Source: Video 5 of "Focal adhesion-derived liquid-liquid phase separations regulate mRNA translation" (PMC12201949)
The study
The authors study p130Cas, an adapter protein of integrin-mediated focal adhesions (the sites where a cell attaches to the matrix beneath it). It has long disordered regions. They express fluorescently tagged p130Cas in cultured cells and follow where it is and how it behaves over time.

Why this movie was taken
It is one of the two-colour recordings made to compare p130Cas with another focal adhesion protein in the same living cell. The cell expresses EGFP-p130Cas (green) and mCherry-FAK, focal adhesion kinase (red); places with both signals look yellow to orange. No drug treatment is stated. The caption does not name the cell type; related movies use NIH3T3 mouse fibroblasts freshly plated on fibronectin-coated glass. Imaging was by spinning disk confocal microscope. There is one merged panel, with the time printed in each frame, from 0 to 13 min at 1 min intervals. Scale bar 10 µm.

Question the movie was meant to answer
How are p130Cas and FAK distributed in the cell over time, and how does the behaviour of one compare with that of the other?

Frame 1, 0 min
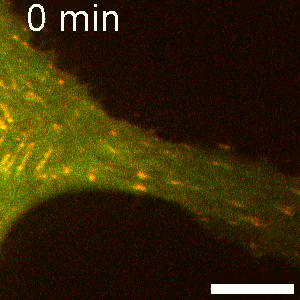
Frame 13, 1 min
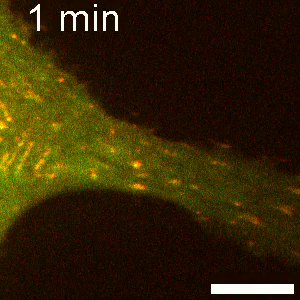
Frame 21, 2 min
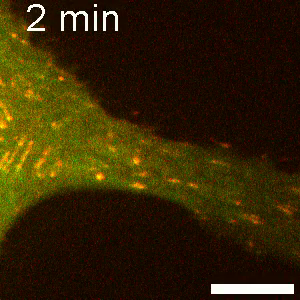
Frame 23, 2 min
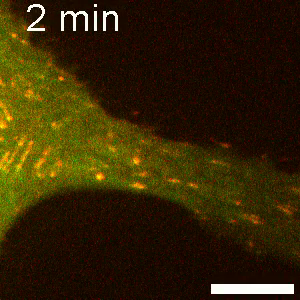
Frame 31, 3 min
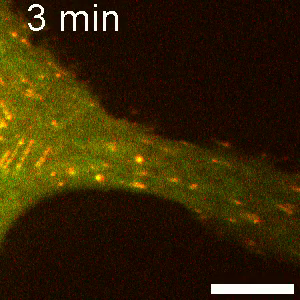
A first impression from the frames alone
A p130Cas/FAK spot appears to detach from a small adhesion, leaving a thin streak in place. Seen: at 0 min a bright two-protein spot overlies a short streak. At 1 min a spot of similar brightness lies about 1.3 µm away, and a thin streak remains at the old site. Inference: a loosely held assembly may have left an integrin-anchored complex, carrying both proteins. This would make the adhesion a source of cytoplasmic assemblies rather than only a site of exchange. Loss of one spot and formation of another is not excluded at 1 min sampling.

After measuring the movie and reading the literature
Adhesion protein droplet appears to leave its adhesion
In one event in one cell, a bright spot of p130Cas and FAK over a small adhesion is replaced a minute later by a spot 1.4 µm away with a faint streak left behind; the authors show this same event in Figure 2F as a droplet emerging from an adhesion.

Detachment is not proven by this movie. It would need spot identity, mass transfer and formation at the adhesion. Identity could not be established, mass does not balance, and no image precedes 0 min.

What is seen is real. Frames 1 to 20 are two time points. At 0 min a compact spot of p130Cas and FAK lies on a short adhesion near the concave edge; at 1 min a round spot sits 1.40 µm away and a weaker, elongated streak with both proteins remains. Drift and saturation are negligible. Brightness matches only loosely: with the streak subtracted, the first spot has 55-60% of the later signal. This is one event in one cell.

Moving off is my favoured reading, at about 60%, because the only bright candidate within reach is the one on the streak and later steps, if linked correctly, are as long. But my test for new spots failed: all 46 bright detections had a predecessor within 2 µm, 35 were near-stationary, and for the 11 that shifted, random points in this crowded arm do so 78% of the time. Loss of one spot and growth of another therefore stays open, as the reader said. So does a droplet drifting over the adhesion, since planes were combined.

Outside this movie, Video 1 gives one better resolved event. A fixed adhesion maximum brightens in place, the bright part steps away, and a weaker maximum stays; the droplet returns and leaves again. In Video 4 one droplet, already formed at 0 min, moves inward from beside an adhesion that persists. Videos 2 and 3 were viewed but not scored. There is no integrin marker, so an 'integrin-anchored' remnant is inference.

The source paper reports the finding. Figure 2F uses this cell, these times and this spot, and its line scans rise in both channels. The text says FAK co-emerges from adhesions with p130Cas, Figure 1B plots a departing droplet with the adhesion peak still present, and the Discussion says adhesions give rise to these condensates, which is the reader's inference. The nearest other papers I opened are Case et al., on p130Cas and FAK phase separation in building adhesions, and Hoffmann et al., on adhesions releasing the complexes they recruit.

Left over are the undiscussed streak and the brightening, which may be focus. The first reader rediscovered the movie's intended result, with a fair caveat on sampling; interest as a new lead is low.

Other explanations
1. A droplet already in the cytoplasm overlay the streak and drifted past (25%). For: it already exists at 0 min; Methods say droplets were imaged about 2-3 µm above adhesions and planes were combined for representation, so projected overlap is possible. 22-24% of random arm points at 0 min lie within 1.5-1.6 µm of a bright maximum. Against: in-place brightening before departure in Video 1, in another cell. This rival shares spot identity with the best explanation.
2. One spot dissolved and another formed 1.4 µm away (35-40%). For: flux not conserved; 1 min sampling; spots fade and brighten (14 of the bright maxima had no match within 0.5 µm the next minute). Against: nothing decisive. All 46 bright detections had a maximum within 2 µm a minute before, but 35 are near-stationary and include adhesions; for the other 11, random arm points succeed 78% of the time (60% at 0 min), so 11 of 11 is about p = 0.07.
3. The adhesion slid or disassembled (below 5%): a streak remains.
4. Drift, splice or display artefact (below 2%): checks.
5. Endosome or vesicle carrying both proteins: not tested here; the paper argues for condensates with FRAP and hexanediol. Independent of rivals 1-4.

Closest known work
PMC12201949 (source, opened): same event, same cell, same interpretation.
PMC8791637 (Case et al. 2022, opened, passages): p130Cas and FAK phase separate in vitro and promote integrin clustering; passages concern assembly of adhesions, not droplets leaving.
PMC4040925 (Hoffmann et al. 2014, opened, passages): CAS, FAK and others pre-assemble in the cytosol and stationary adhesions release the complexes they recruit; measured by FCCS and FRAP, not visible droplets.
PMC10435235 (abstract only): phospho-Cas clusters precede adhesions.
Left as new: only the unremarked residual streak and the brightening, neither established as biology.

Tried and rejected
Mass conservation: came out against simple splitting (1.7x red, 1.5x green excess). Nearest-predecessor test: 46 of 46, but the matched random baseline is 60% at 0 min and 78% on average, so it is uninformative and no longer used as support. Green streak fits from 4 to 6 min broadened into background and were not used. Display, splice and drift artefacts rejected. Video 4 adhesion flux not compared quantitatively, because adhesions there move and change. Photoconversion and integrin-marker tests cannot be run on these files.

